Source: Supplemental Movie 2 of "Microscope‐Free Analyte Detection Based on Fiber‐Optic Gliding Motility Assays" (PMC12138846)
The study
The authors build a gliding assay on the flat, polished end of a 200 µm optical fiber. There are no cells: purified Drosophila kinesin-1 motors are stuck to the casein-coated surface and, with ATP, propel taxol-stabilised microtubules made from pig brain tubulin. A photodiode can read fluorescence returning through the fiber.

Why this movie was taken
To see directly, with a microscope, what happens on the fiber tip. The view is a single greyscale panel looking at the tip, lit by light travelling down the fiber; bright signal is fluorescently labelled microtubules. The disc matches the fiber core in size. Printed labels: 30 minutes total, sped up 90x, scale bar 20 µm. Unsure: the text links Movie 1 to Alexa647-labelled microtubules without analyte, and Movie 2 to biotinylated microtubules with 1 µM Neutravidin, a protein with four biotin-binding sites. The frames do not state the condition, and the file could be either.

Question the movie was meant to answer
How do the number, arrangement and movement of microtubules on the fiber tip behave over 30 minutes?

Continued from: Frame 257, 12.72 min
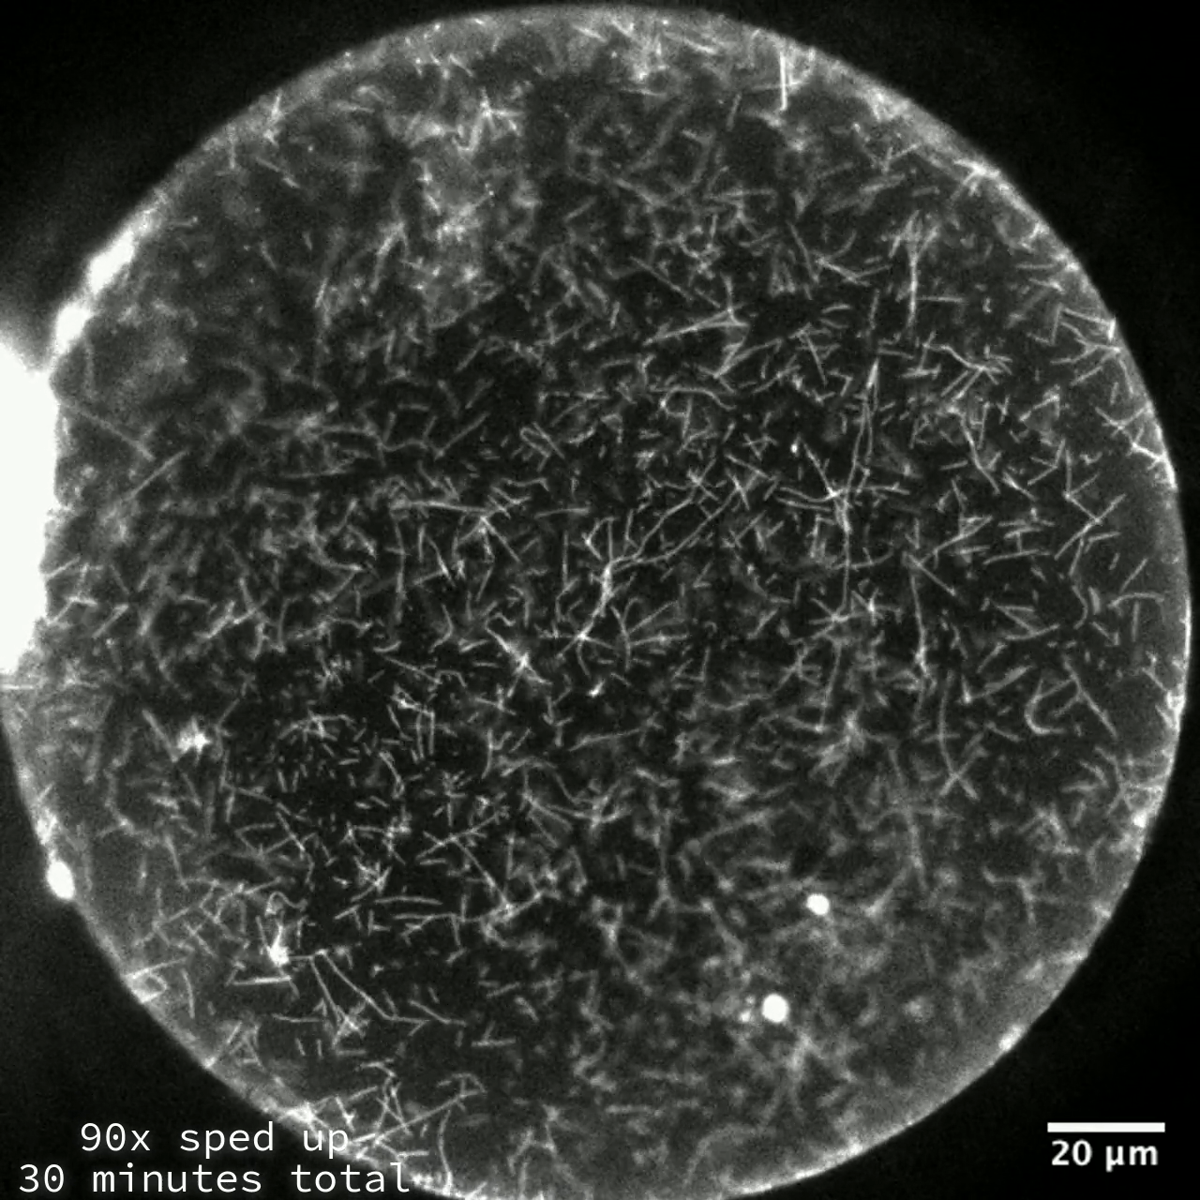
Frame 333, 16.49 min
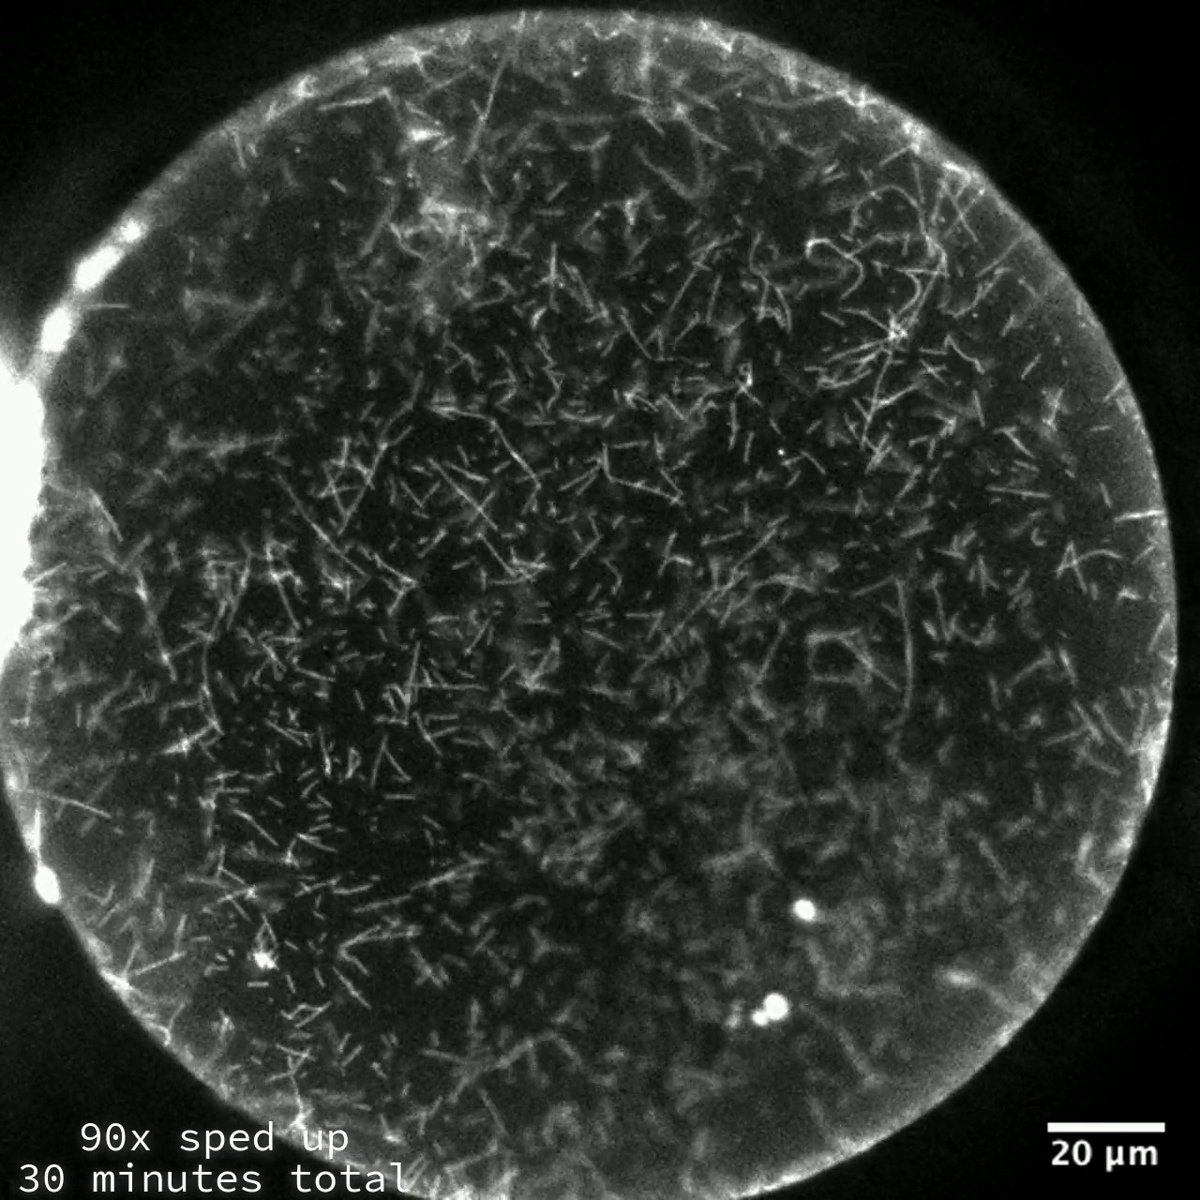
The kinesin carpet keeps moving a population that is still thinning, and it pulls apart structures that had seemed lasting. In sharp areas, filament length per area falls to about a third of the start. The branched central strands are no longer recognisable by 13.36 min, so their joins could be undone or the strands glided away. The node near the left rim loses much of its compact mass, stretching by 13.36 min, but its core stays within about a micrometre of the same point and ends as a small, bright, elongated body with a few arms. Motors probably draw filaments off an anchor that survives. The lower-left knot also keeps its place, although its fringe varies.

Toward the upper-right rim, curved, hooked strands and a branching node stand out by 16.49 min. Motors may have bent filaments whose leading ends were pinned or blocked, while sticking could join several together; I did not see the bending itself.

The round clump is not fully fixed: it creeps by about 2-3 µm toward the round spot above it, and a second bright bead now sits against it. Gliding filaments may tug it along. Filaments also look sparser toward the upper-left rim, but soft focus there prevents attributing this to detachment.

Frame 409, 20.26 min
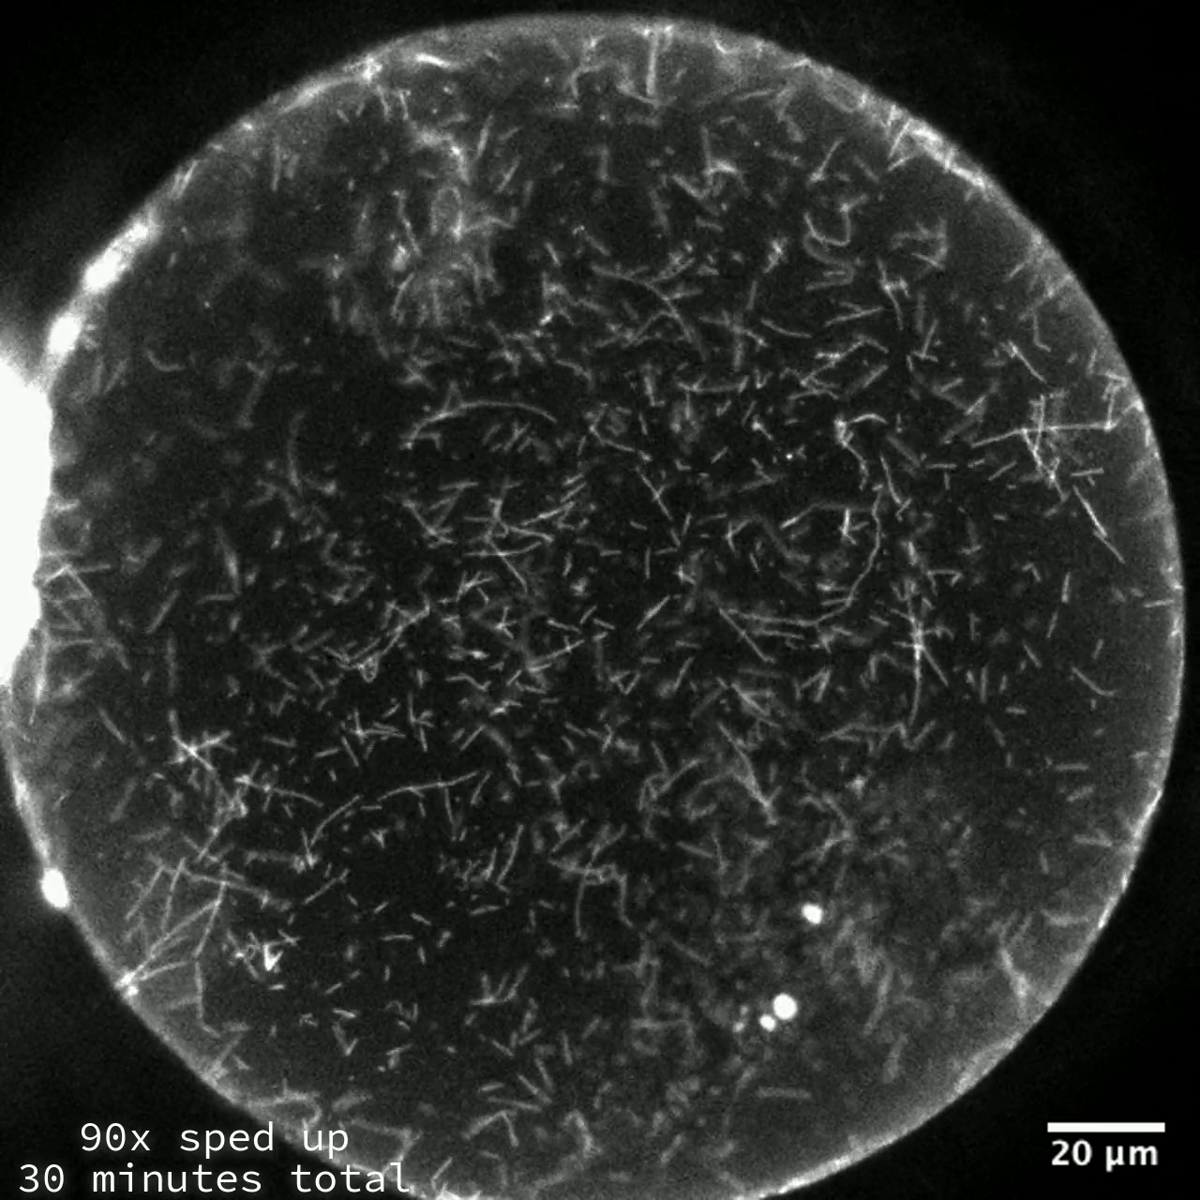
The kinesin carpet now holds an uneven microtubule population, gliding at about 0.3 µm/s, with thinning on the left and chains or stars forming elsewhere. Left of centre toward the upper-left rim, filaments decline gradually, leaving a wide, sparse area by 20.26 min. Individual filaments there still resolve, so soft focus is unlikely to explain it all. Motors may have carried filaments away, or short ones may have detached; I cannot tell which. Across the sharp areas, filament length per area falls only slightly.

Near the lower-left rim, short strands gather from about 19.02 min into a branched network. The star above it stands on the same spot as the left-rim node that had shrunk earlier and carries several arms again, so this anchor keeps releasing and recapturing filaments. A crossing star also stands near the right rim at the end, and right of centre an arc about 40 µm long probably joins several filaments. Sticking could stabilise these joins, but the hooked upper-right strands have gone, so such arrangements remain reversible.

The diffuse upper-left gathering, the lower-left knot and the bright beads keep their places, supporting local anchoring, although the knot is less compact.

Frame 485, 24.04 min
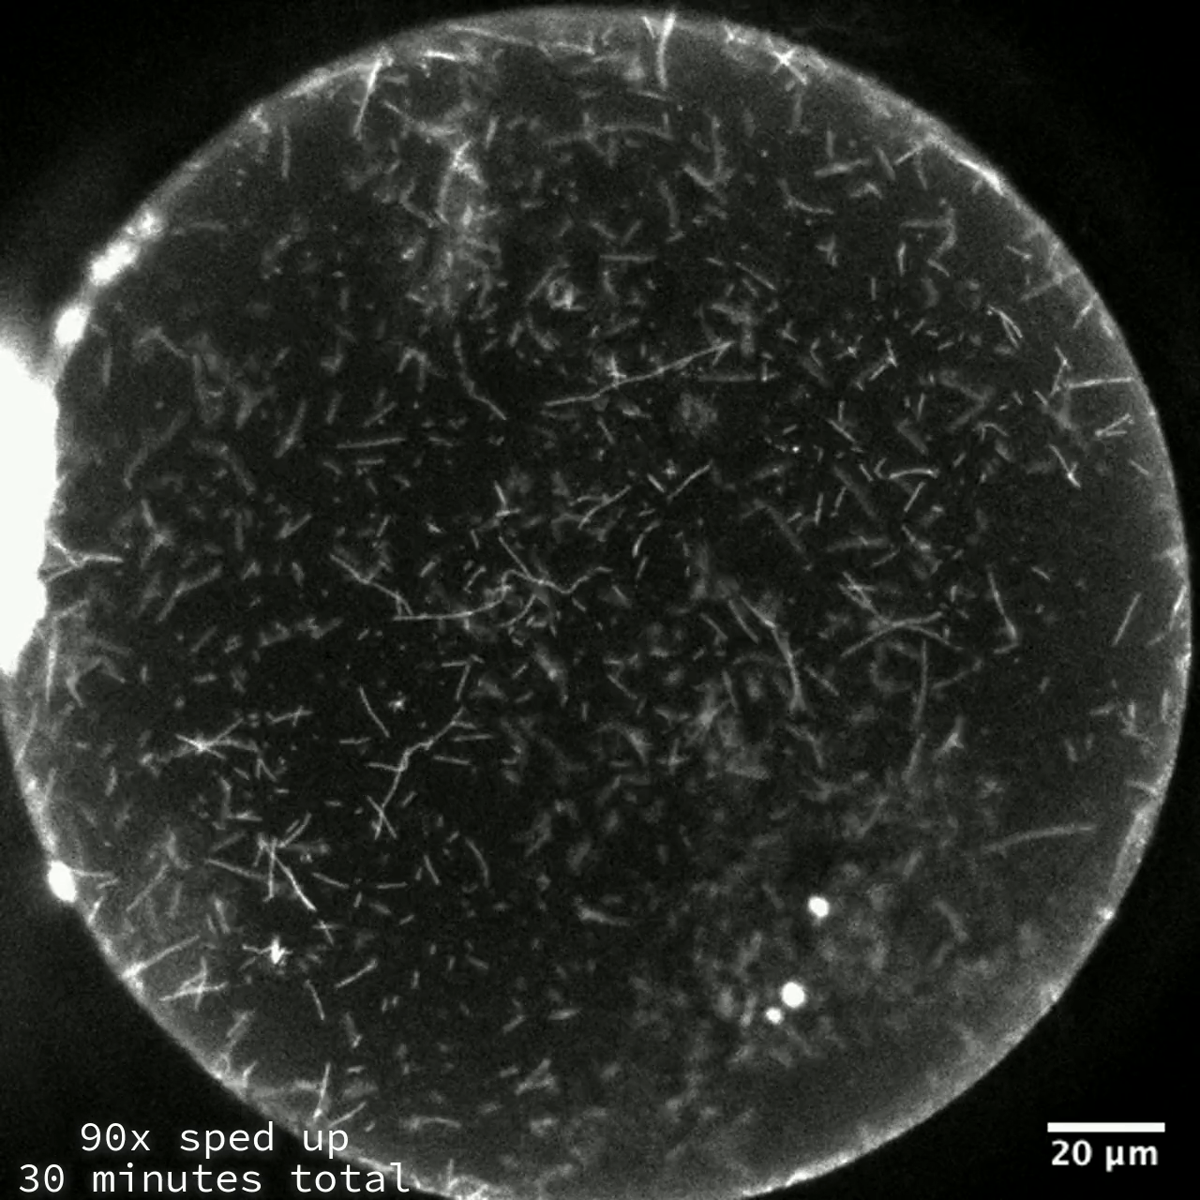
The kinesin carpet keeps reshuffling a thinning microtubule population, still gliding at about 0.3 µm/s, and chains appear and vanish on a timescale of a minute or so. In the lower-left interior and toward the bottom of the tip, gaps between short filaments widen by 24.04 min. In equally sharp areas filament length per area falls by about a quarter over this interval and straight runs become somewhat shorter, so focus does not explain the loss; detachment, breakage or transport could each contribute. The sparse area toward the upper-left rim regains some filaments, so part of that earlier thinning was probably redistribution.

The crossing star near the right rim collapses into a tangle by 20.91 min, then opens, and the long arc is lost. New jointed strands, about 20-35 µm long, span the centre and lower-left interior at the end. Probably several filaments have stuck together, but the strands break or glide away again.

Near the lower-left rim, the branched network is rearranged and mostly dispersed, while the star above it, the knot and the round spot stay anchored. The clump below that spot creeps by about another micrometre. The upper-left gathering persists but narrows, so only part seems held.

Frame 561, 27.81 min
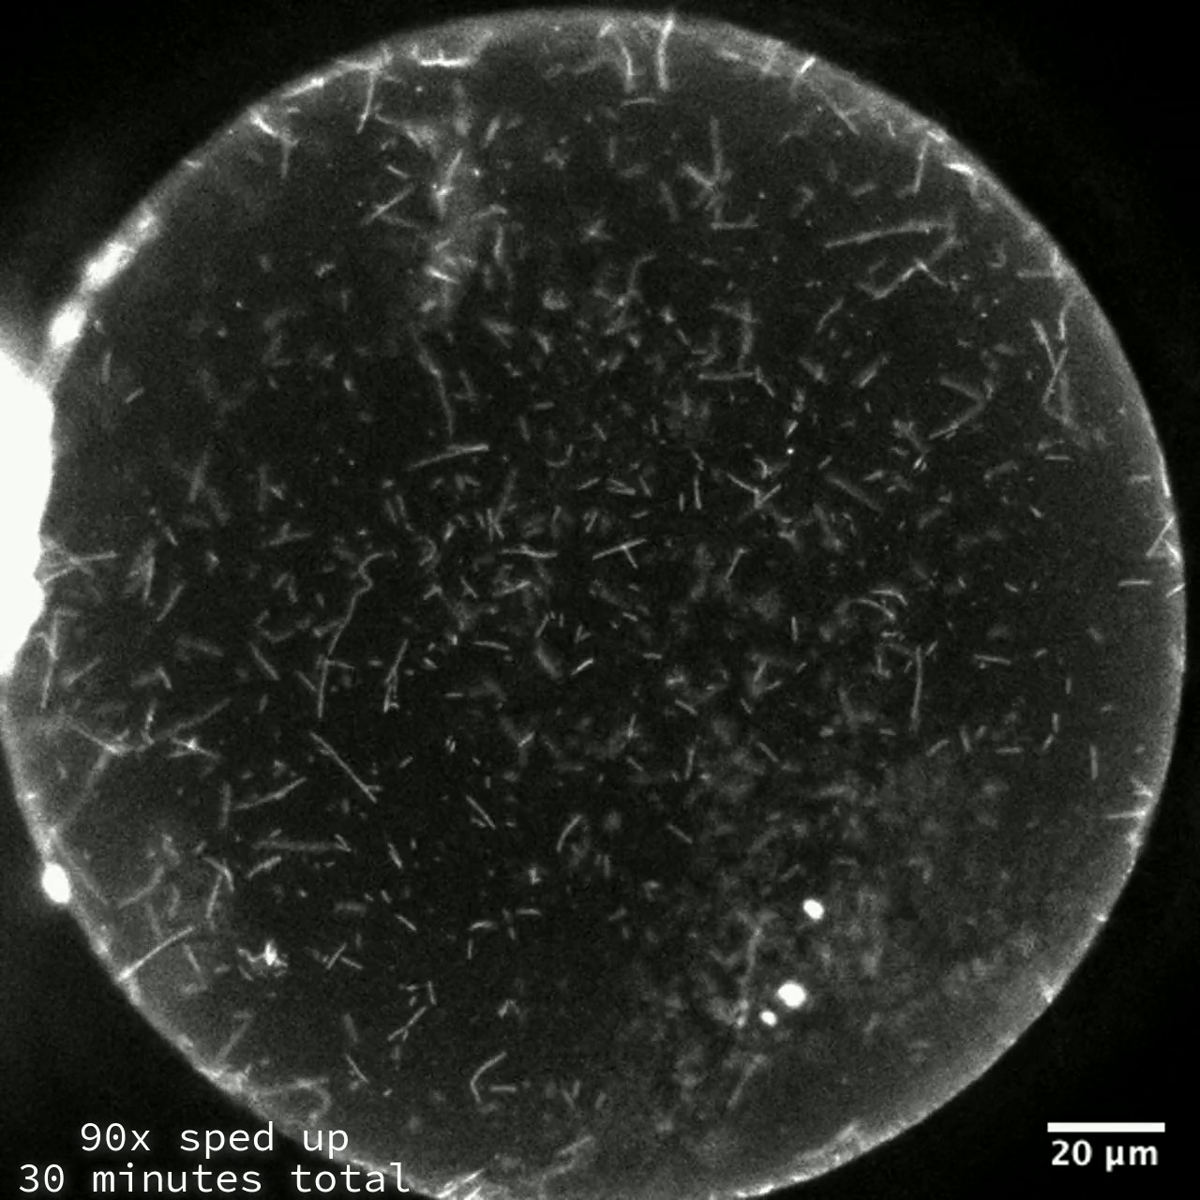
The kinesin carpet is moving joined microtubules as units. From 25.93 to 27.17 min, what looks like one chain, over 30 µm long, glides past the anchored star near the left rim and reaches the rim region. There it does not come apart: from about 27.4 min its front bends and runs down along the rim, and at 27.81 min the strand can still be followed from its tail, past the star, to the rim. Its front is softer, probably because the tip's edge lies at another height, so I cannot tell whether any of it leaves the tip. Left of centre, a shorter kinked chain moves toward the bottom of the tip from 26.57 to 27.81 min while keeping its bend. If these matches are right, they travel at roughly 0.3-0.4 µm/s, the same as the single filaments. Different headings beside a fixed star argue against flow or drift. Anchored motors probably pull each chain along a shared path, with joins outlasting a minute; ordinary sticking could hold them.

Some strands I described as breaking may therefore simply have glided away. The upper-left interior has emptied again, and short filaments remain sparse, consistent with continued loss or redistribution. The lower-left knot, the smaller star and the round spot stay anchored, while the clump below that spot creeps slowly toward it.

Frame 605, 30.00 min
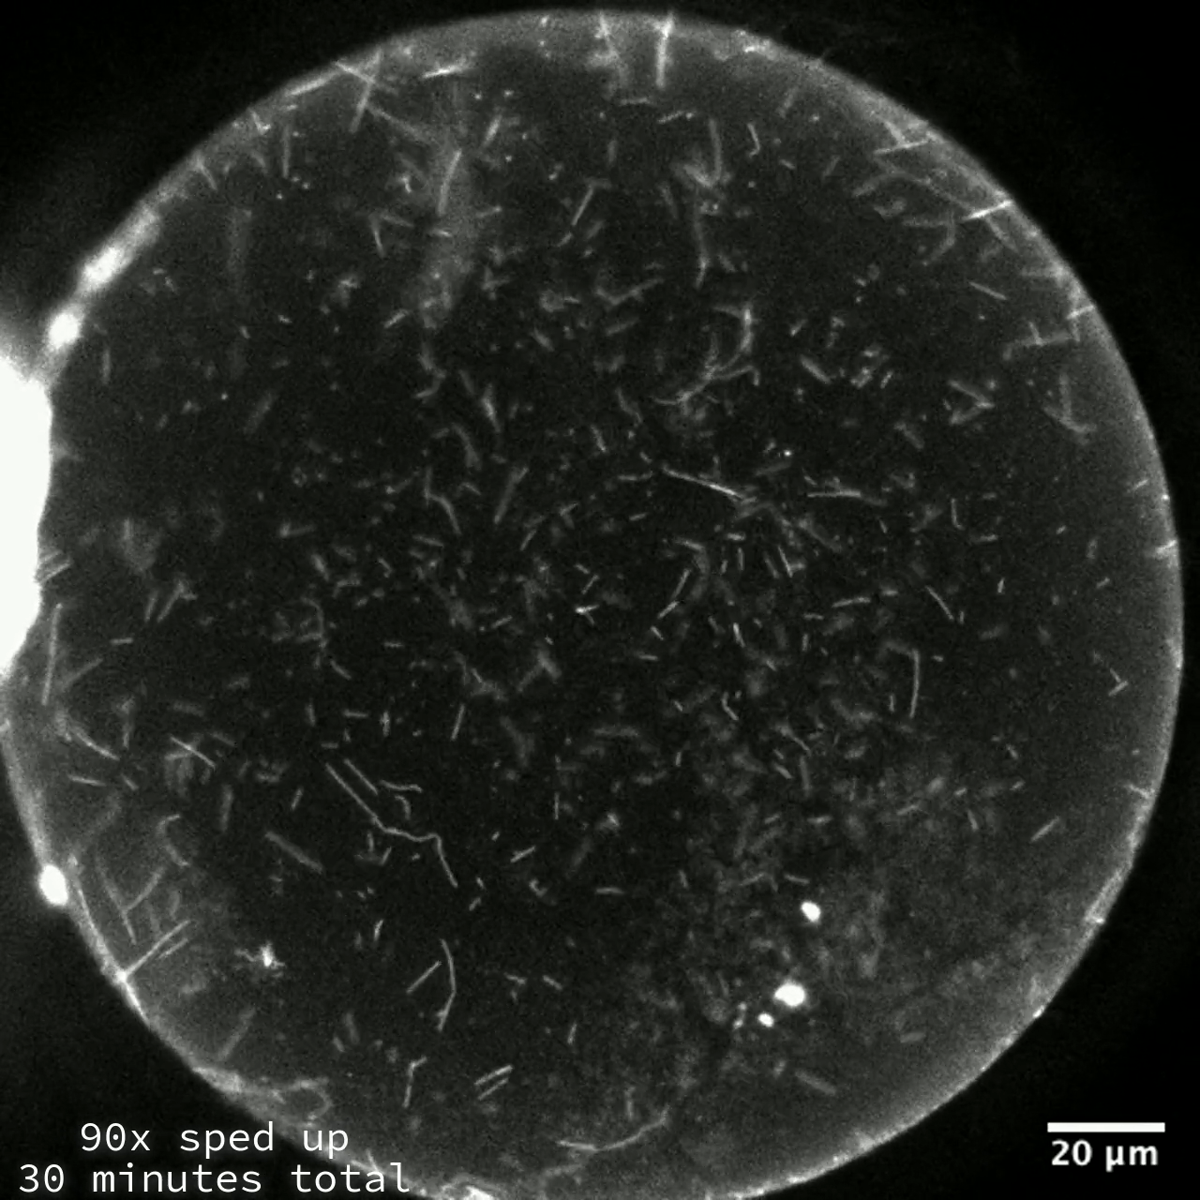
The kinesin carpet is still working at 30 minutes, and it carries linked and straight strands alike at about 0.3 µm/s, close to the pace of single filaments since the first minutes. The kinked chain left of centre, about 30 µm long, keeps its length for the whole interval as its leading end turns toward the bottom of the tip and the rest follows the same curve. Motors probably pull along the whole chain while its front is steered by whichever motors it meets. A strand just ahead looks almost joined to the chain by 28.91-29.25 min, but a gap then opens, so following one track need not mean being linked.

Meanwhile a straight strand of about 13 µm crosses the centre toward the right rim at a similar speed. Joining therefore does not visibly slow the chains; the carpet as a whole runs slower than in other kinesin-1 assays.

The lower-left knot and the round spot stay anchored. Filament length per area in sharp areas is now about a sixth of its starting value, and straight runs are shorter, about 4 µm. The condition is still not stated, but the tip has none of the thick, curled, locked bundles and rings that one label forms in the companion movie, so the few joins here more likely come from ordinary sticking than from Neutravidin.

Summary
Surface-anchored kinesin-1 uses ATP to step toward microtubule plus ends, so filaments glide minus end first over the fiber tip. At 0 min they form a dense, randomly oriented network. Filaments move along their own axes at about 0.3-0.4 µm/s from about 1 min onward, with no clear slowing, below the 0.6-1 µm/s of other kinesin-1 assays (PMC12100704, PMC3108588). Roughly a quarter of the isolated ones hardly move over 6 seconds. Nodes and aligned groups form and dissolve, mostly within tens of seconds, as crowding and collisions would produce. Filaments fill an empty patch near the lower right rim between about 3.9 and 4.4 min.

The layer thins throughout. Long strands form, glide and leave or come apart, and a kinked chain and a straight strand are still gliding at 30 min. By then few filaments remain, most of them short, around an anchored knot, a star near the left rim and bright beads, one of which creeps by several micrometres. Detachment, motor-driven breakage, wear and light damage could all contribute to the loss; the movie does not separate them.

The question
Number clearly falls, and from early on: in equally sharp areas, filament length per area drops by about a fifth by 3 min, to half by 9 min and to about a sixth by 30 min. Because overlaps hide filaments in the dense layer, the real fall is probably larger; fading may exaggerate it. Arrangement changes from a dense mesh with transient nodes to isolated filaments, a few chains and persistent anchored spots, without a common direction. Movement continues to the end at an almost constant speed. The condition is not printed, but this single label never forms the thick, curled, locked bundles and rings of one label in the two-label companion movie. It is therefore probably the analyte-free case, and the two file labels may be swapped relative to the text.

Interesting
1. The filaments disappear while the motors keep their speed. Loss of filaments, not loss of motor activity, may limit how long the tip stays usable. Straight runs also shorten, from about 5.6 µm (inflated by overlaps) to 4 µm, most clearly after 20 min; in other gliding assays breakage and wear at filament ends shorten microtubules (PMC5175155). Sure of the loss, unsure of its cause. Test: measure number and length with and without ATP, at several light doses and with oxygen scavenger.

2. A kinked chain keeps its length while following its leading end (27.81-30.00 min), as fast as single filaments. Joins may withstand motor forces while motors steer the front. Fairly sure of the motion, unsure what joins it. Test: mix two filament labels and track joints.

3. A chain that reaches the left rim at about 27.2 min bends and runs along the rim instead of vanishing at once. The edge may guide filaments as well as lose them. This rests on one partly blurred strand. Test: image the fiber's side, and compare loss on tips with motor-free rims or on larger flat surfaces.

